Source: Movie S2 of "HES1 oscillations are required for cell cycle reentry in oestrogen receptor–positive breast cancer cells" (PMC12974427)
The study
The authors use the CDK4/6 inhibitor palbociclib on cultured oestrogen receptor-positive breast cancer cells (MCF-7) as an in vitro model for studying dormancy and reactivation, and follow the transcription factor HES1 in single living cells over several days.

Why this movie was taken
It is the drug-treated member of a set that also includes a vehicle (DMSO) control and a drug-release movie. The MCF-7 cells carry an mVenus tag on endogenous HES1 (CRISPR knock-in). They were treated with palbociclib for 5 days, then imaged continuously for about 48 h by live confocal microscopy. Single panel, one channel: yellow is mVenus-HES1, which also serves as a nuclear marker. When a cell enters mitosis the nuclear envelope breaks down and the signal spreads into the cytoplasm. The printed clock (h:min:s) runs from 0:00:00 to 49:29:55 over 199 frames, about 15 min apart. Scale bar 50 µm.

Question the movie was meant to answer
How do cells in this field behave over two days after palbociclib treatment, and do any of them divide?

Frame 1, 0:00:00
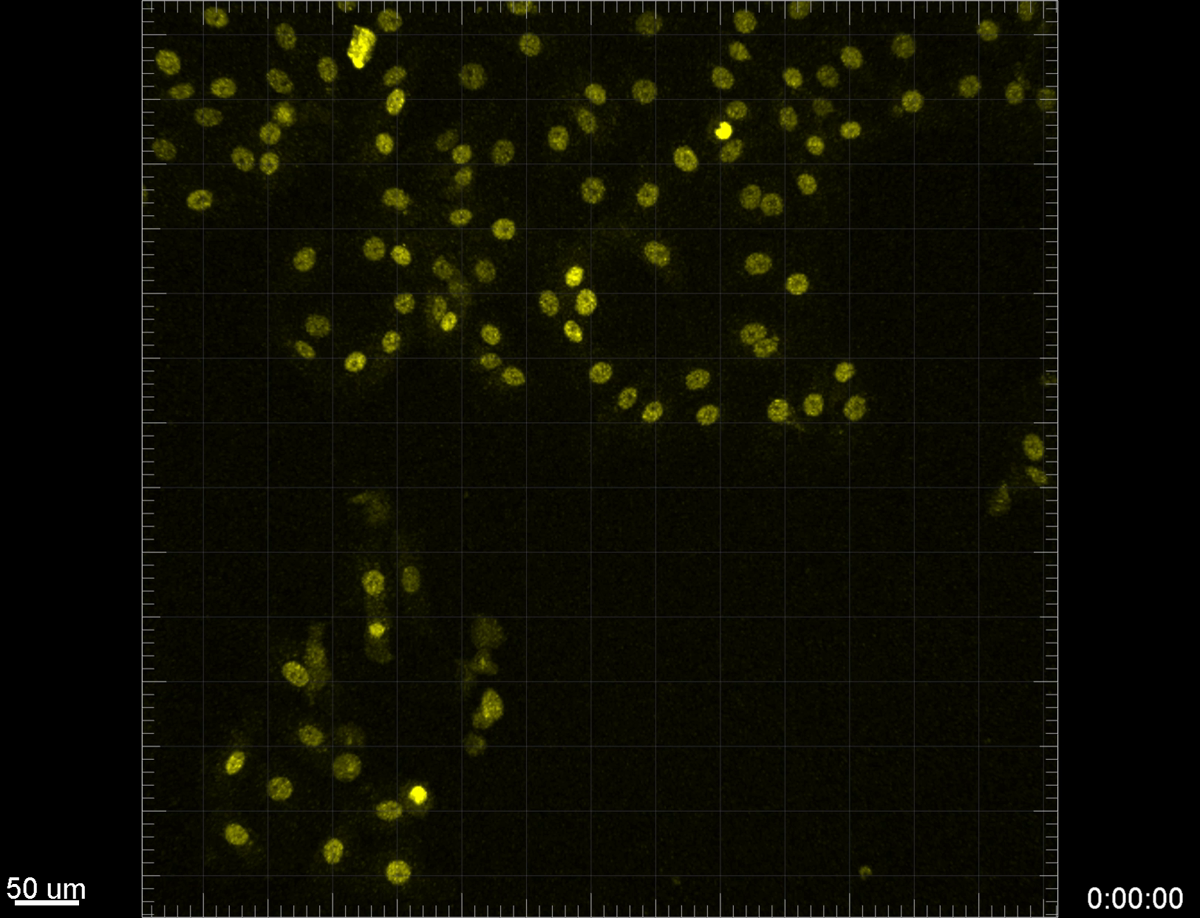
These are oestrogen receptor-positive MCF-7 cells, whose proliferation normally depends on cyclin D-CDK4/6 phosphorylating RB, which frees E2F to switch on S-phase genes. Palbociclib blocks that kinase step, so RB-competent cells should stall in G1. HES1 is a short-lived transcriptional repressor that shuts down its own gene. In other work its level fluctuates in single cells, and it can repress CDK inhibitors such as p21, linking it to the choice between cycling and arrest. Tagging the endogenous protein lets the experiment ask whether five days of drug hold every cell, and how HES1 behaves meanwhile.

The population now looks like interphase. Roughly a hundred cells keep mVenus-HES1 inside intact oval nuclei, with darker patches that are probably nucleoli, and I see no clear rounded mitotic cell with signal spread throughout. HES1 differs severalfold between neighbours, as expected if cells fluctuate out of step, though focal depth may contribute. The cells form a loose sheet beside large empty areas. A few very bright, compact bodies are probably condensed dying cells or debris, and several irregular cells near the gap have diffuse signal, perhaps from stress or autofluorescence. One frame fits G1 arrest but cannot prove it; divisions must be sought over time.

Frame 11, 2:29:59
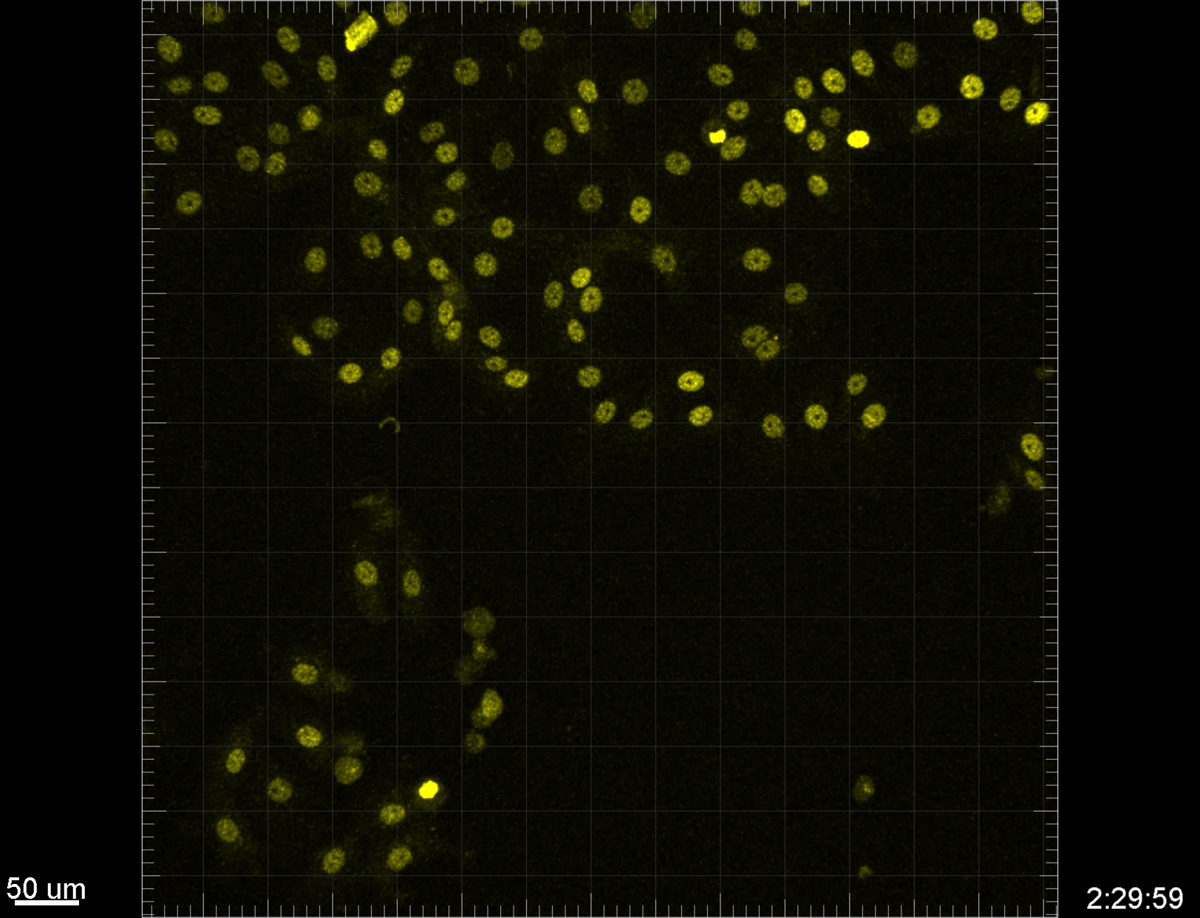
The arrested cells keep regulating HES1 individually while none visibly enters mitosis. In the upper part of the sheet, several nuclei gain mVenus-HES1 within about an hour. One textured, ordinary nucleus becomes the brightest in its neighbourhood by 1:45, and stays bright. A nucleus along the sheet's lower edge climbs over the same period then eases slightly, while another nearby dims. Opposite changes in neighbours argue against illumination or focus shifting the whole field, and fit HES1 synthesis, rapid turnover and self-repression running out of step; focal depth could still exaggerate individual changes. Two and a half hours is too short to call this oscillation.

The brightest nucleus is saturated, so its texture is lost. It keeps a sharp oval outline without signal spreading into the cytoplasm, so a HES1 surge is likelier than mitosis, though early condensation or death remains possible. Edge cells shift by up to roughly 15 µm, so the block on proliferation leaves motility intact.

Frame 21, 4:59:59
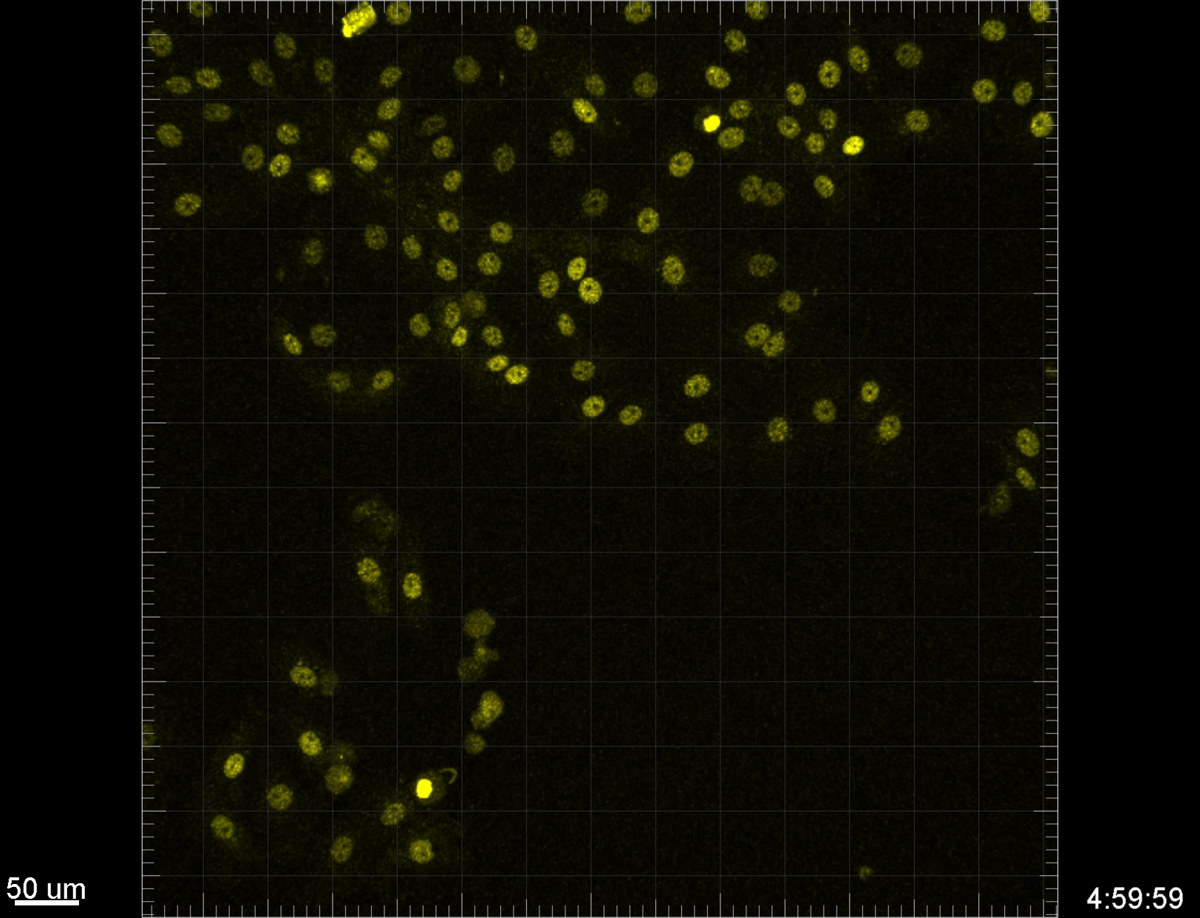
HES1 surges are now relaxing in some arrested cells while building in others, so the protein is being turned over within hours. Several nuclei near the sheet's upper right fall back, as do several along its lower edge, where one bright nucleus fades progressively over about an hour. In the sheet's interior, one member of a touching pair gains mVenus-HES1. The mixed directions argue against bleaching alone. Falling signal fits rapid degradation plus self-repression, but one rise and fall does not establish a rhythm; earlier work in such cells describes a roughly daily cycle with faster fluctuations.

I see no division. The brightest nucleus keeps a sharp outline and has begun to lose signal gradually since about 3:00, so a HES1 surge past its peak is likelier than condensation. A hazy cell with a bright centre, in the upper left since the start, jumps about 55 µm between 3:00 and 3:15 and persists to 5:00 without splitting. An attached cell would not normally move that far in fifteen minutes, so it is probably loosely attached or dying rather than delayed in mitosis.

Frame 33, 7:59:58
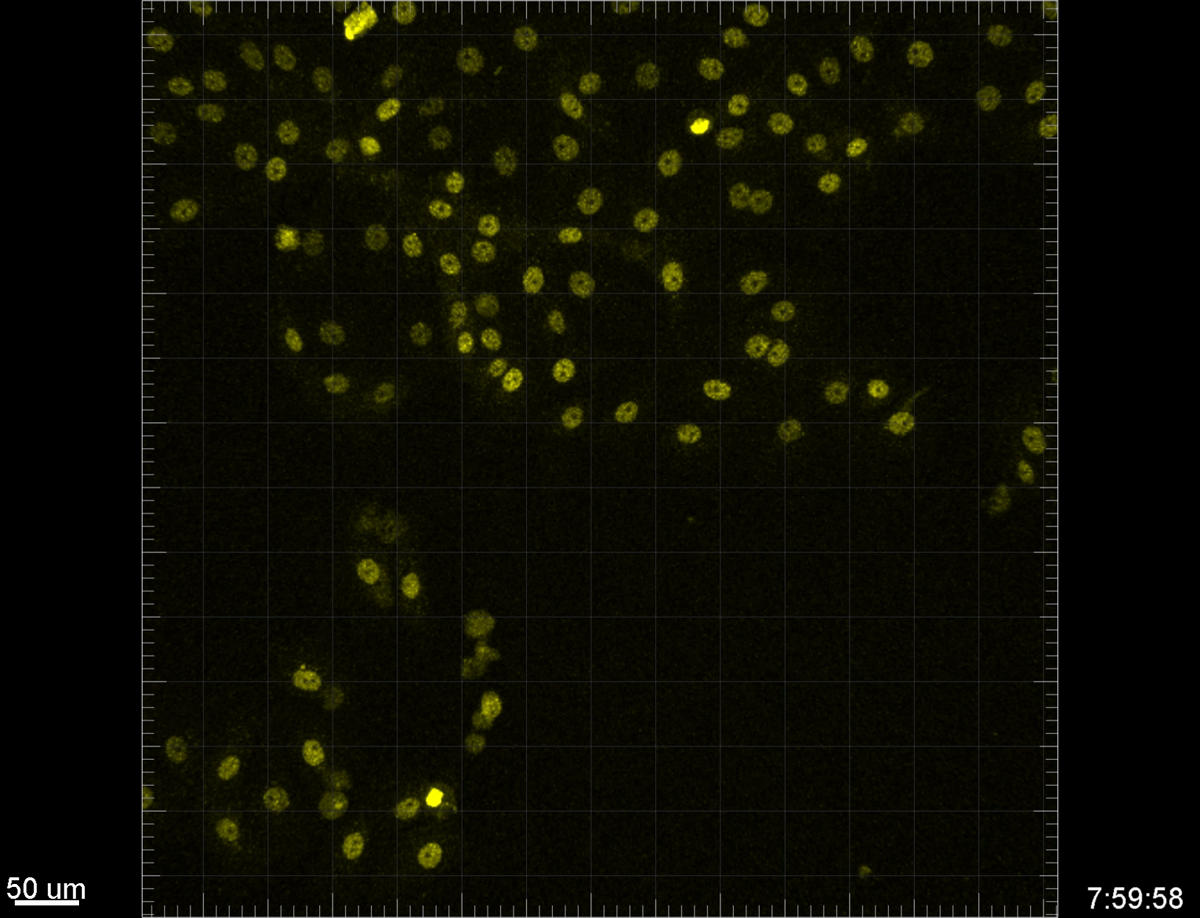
The arrested cells keep switching mVenus-HES1 up and down individually, with no division visible after eight hours. The very bright nucleus in the sheet's upper right loses most of its signal between about 5:00 and 6:00 and keeps fading to 7:00, regaining its dark patches, so this was a reversible surge in a living nucleus, consistent with rapid HES1 degradation. Meanwhile, a nucleus in the upper left brightens within an hour and stays high. The most intense compact nucleus nearby does not recover, and condensation or death remains plausible there. Another, dim upper-right nucleus vanishes within fifteen minutes, between 7:45 and 8:00; nuclear rupture, detachment or envelope breakdown could each do this, so daughters must be looked for.

Cells also remain motile. The touching interior nuclei move from about 22 to 42 µm apart while both lose signal, which is migration, since they were already two nuclei. The hazy bright-centred cell shifts about 50 µm, mostly between 6:00 and 7:00, and settles beside a nucleus that was already there, so they are not daughters. Eight hours without splitting, plus repeated jumps, favours a loosely attached, probably dying cell.

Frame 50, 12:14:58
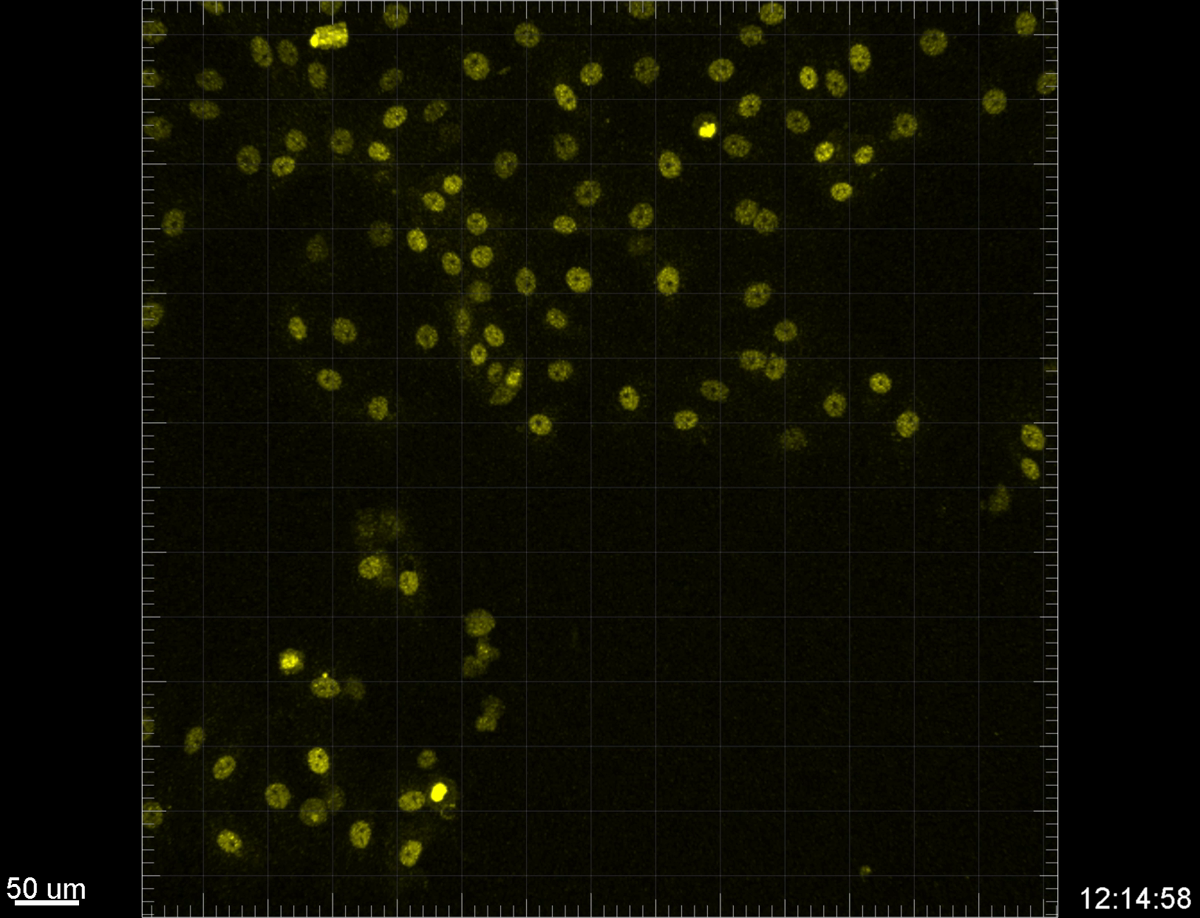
Most cells remain arrested through twelve hours: I see no nucleus break down and yield daughters. Where the dim upper-right nucleus vanished at 8:00, only faint diffuse mVenus-HES1 appears over the next hours, without rounding or daughters, so nuclear rupture or death is likelier than mitosis. HES1 levels elsewhere still move independently, rising in one interior nucleus near the sheet's centre while fading in several along the lower edge.

One lower-edge cell needs watching. Its bright nucleus narrows by about 10:45, and by 11:30 diffuse mVenus-HES1 fills an elongated area beside it. A small bright nucleus persists at 12:15, and the cell has not rounded up with evenly spread signal, so nuclear leakage during stress or death is likelier than mitosis, though an overlapping cell or atypical mitosis remains possible.

The hazy bright-centred cell holds its place until 11:00, moves about 65 µm by 11:15, and a matching cell lies a further 245 µm away in the lower-left cluster at 11:30. It is probably one cell that detached and drifted, since no crawling cell moves so fast. A bright nucleus in the strand of cells beside the gap disappears abruptly around 9:30–9:45 as neighbouring bodies shift, so displacement is likelier than HES1 degradation.

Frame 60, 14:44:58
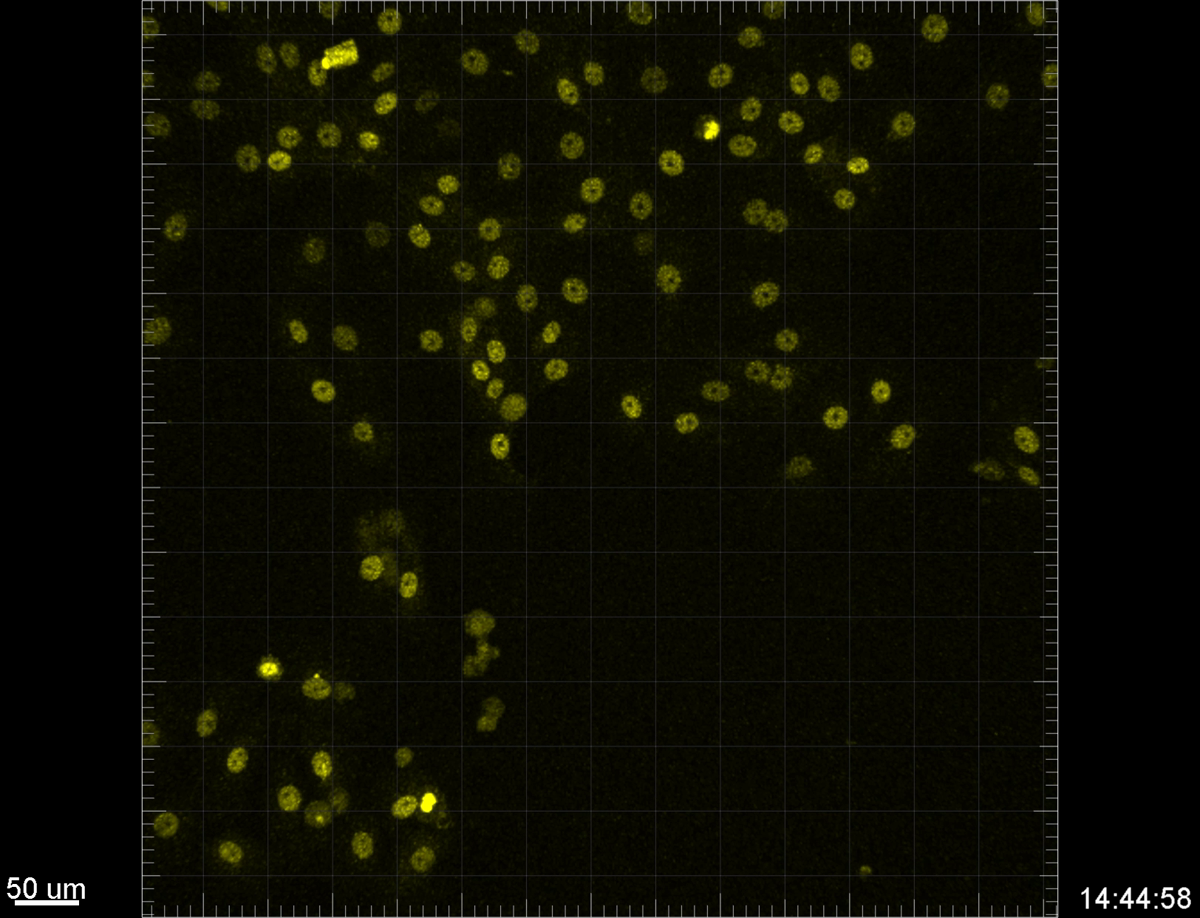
The arrest still holds at almost fifteen hours: every nucleus I can follow stays single, and none yields daughters. The suspect lower-edge cell now argues against the death I favoured. Its narrow bright nucleus and adjoining diffuse area give way by about 13:30 to one rounded, evenly labelled nucleus, which persists. Reversible nuclear leakage followed by resealing would fit, as would two overlapping cells sliding into register; mitotic exit without division is possible but unsupported, since I saw no clear rounding.

A neighbouring cell crawls about 35 µm along the sheet's edge, so motility continues. Several nuclei in the centre and upper right lose mVenus-HES1 while a few hold steady, consistent with ongoing turnover, though modest bleaching or focal drift could contribute.

The hazy bright-centred cell keeps wandering within the lower-left cluster, changing shape without splitting. A compact body nearby becomes more clearly two-lobed, probably fragmentation of a dying cell, since it never resembled a dividing one.

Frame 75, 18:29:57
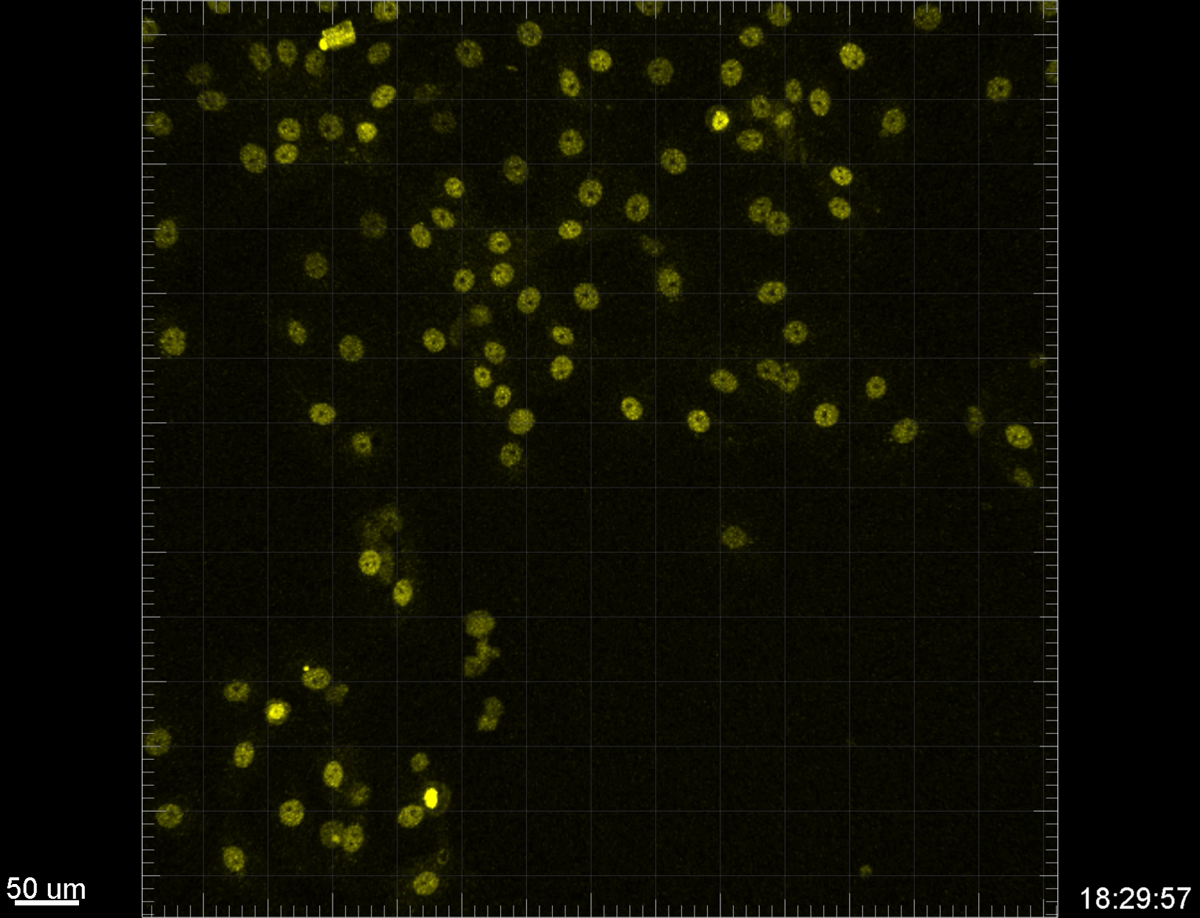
The palbociclib arrest still holds: I see no nucleus yield two daughters, but at least three cells probably come under stress or die. In the crowded centre of the sheet, one nucleus becomes small and intense by 16:30–17:15, then leaves only a faint smear of mVenus-HES1. In the upper right, another turns compact and bright by about 15:45 with diffuse signal beside it, and is gone by 17:00, leaving an irregular faint patch. The nucleus next to it, ordinary until 16:45, then turns irregular and bright from 17:00 and by 18:15 is a bright core inside a diffuse halo. Nuclear condensation followed by leakage or protein loss fits all three; neighbouring cells failing one after the other could share a local stress or coincide by chance. Abortive mitosis is possible, but none visibly divides. A small nucleus near the central cell also brightens, yet returns to an ordinary textured oval, so brightening alone does not signal death.

Motility is intact. A lower-edge cell leaves the sheet and crawls about 70 µm into the gap, mostly before 16:30, then stops. In the lower-left cluster, two nuclei now sit together because separate cells converged. The two-lobed body there again looks like a single mass, which weakens my fragmentation reading.

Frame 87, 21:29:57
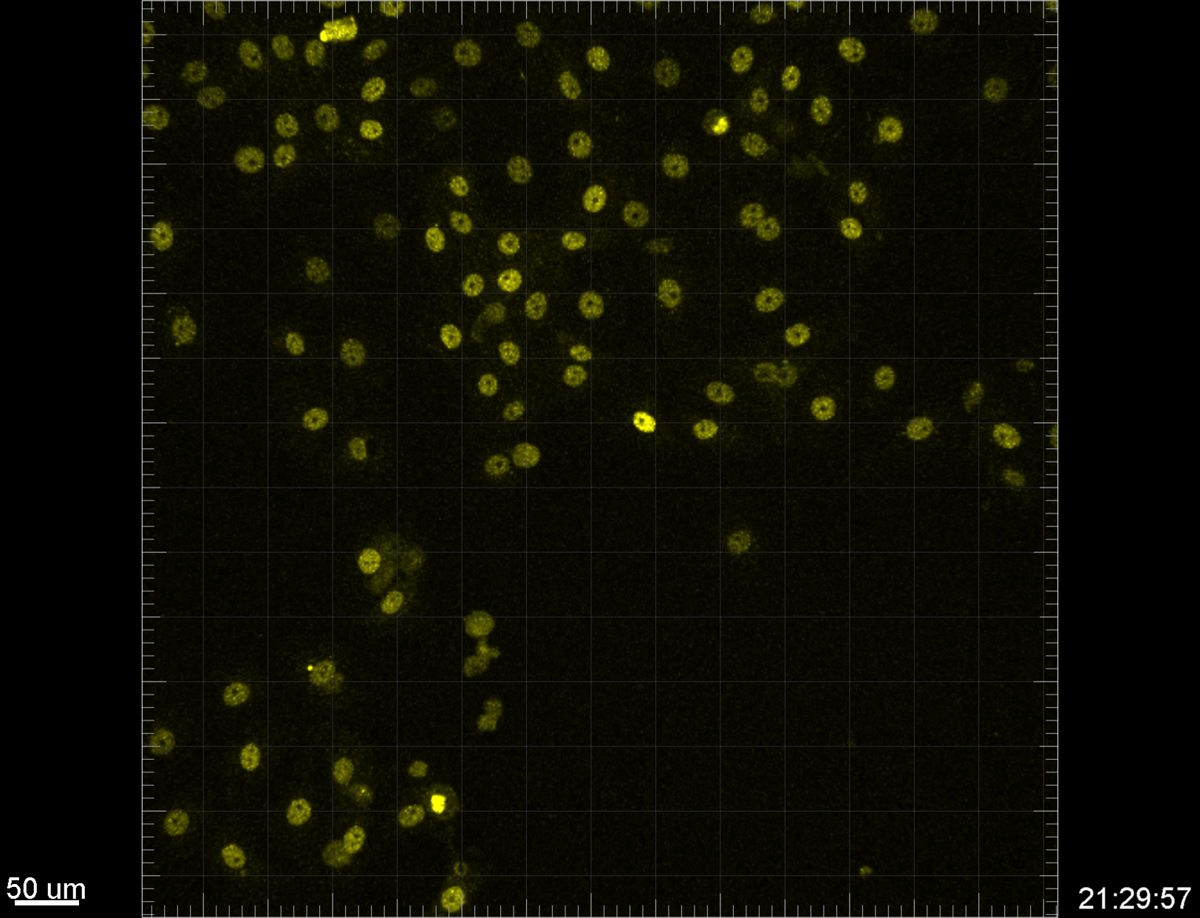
The arrest still holds: no nucleus I can follow breaks down or gives daughters, while HES1 switches on sharply in one cell. Along the sheet's lower edge, a nucleus dips slightly by about 19:30, recovers by 21:00, then becomes the brightest nucleus nearby by 21:30. It keeps a sharp oval outline and a dark patch, so a burst of HES1 synthesis outpacing degradation is likelier than mitosis or death, though early condensation needs checking. Two interior nuclei brighten more modestly by 20:00 and remain elevated, so these rises are not synchronous.

In the lower-left cluster, the bright-centred hazy cell moves about 180 µm in steps between 18:30 and 19:15 and leaves across the edge of the field, so it floats rather than crawls, which fits a detached, probably dying cell. The upper-right cell that collapsed around 17:00 holds its bright core in a halo until about 21:15, then loses the core by 21:30 while a faint halo stays in place. That is protein loss in a dying cell rather than division or detachment. Two nuclei at the lower edge now lie side by side because one cell crawled beside the other.

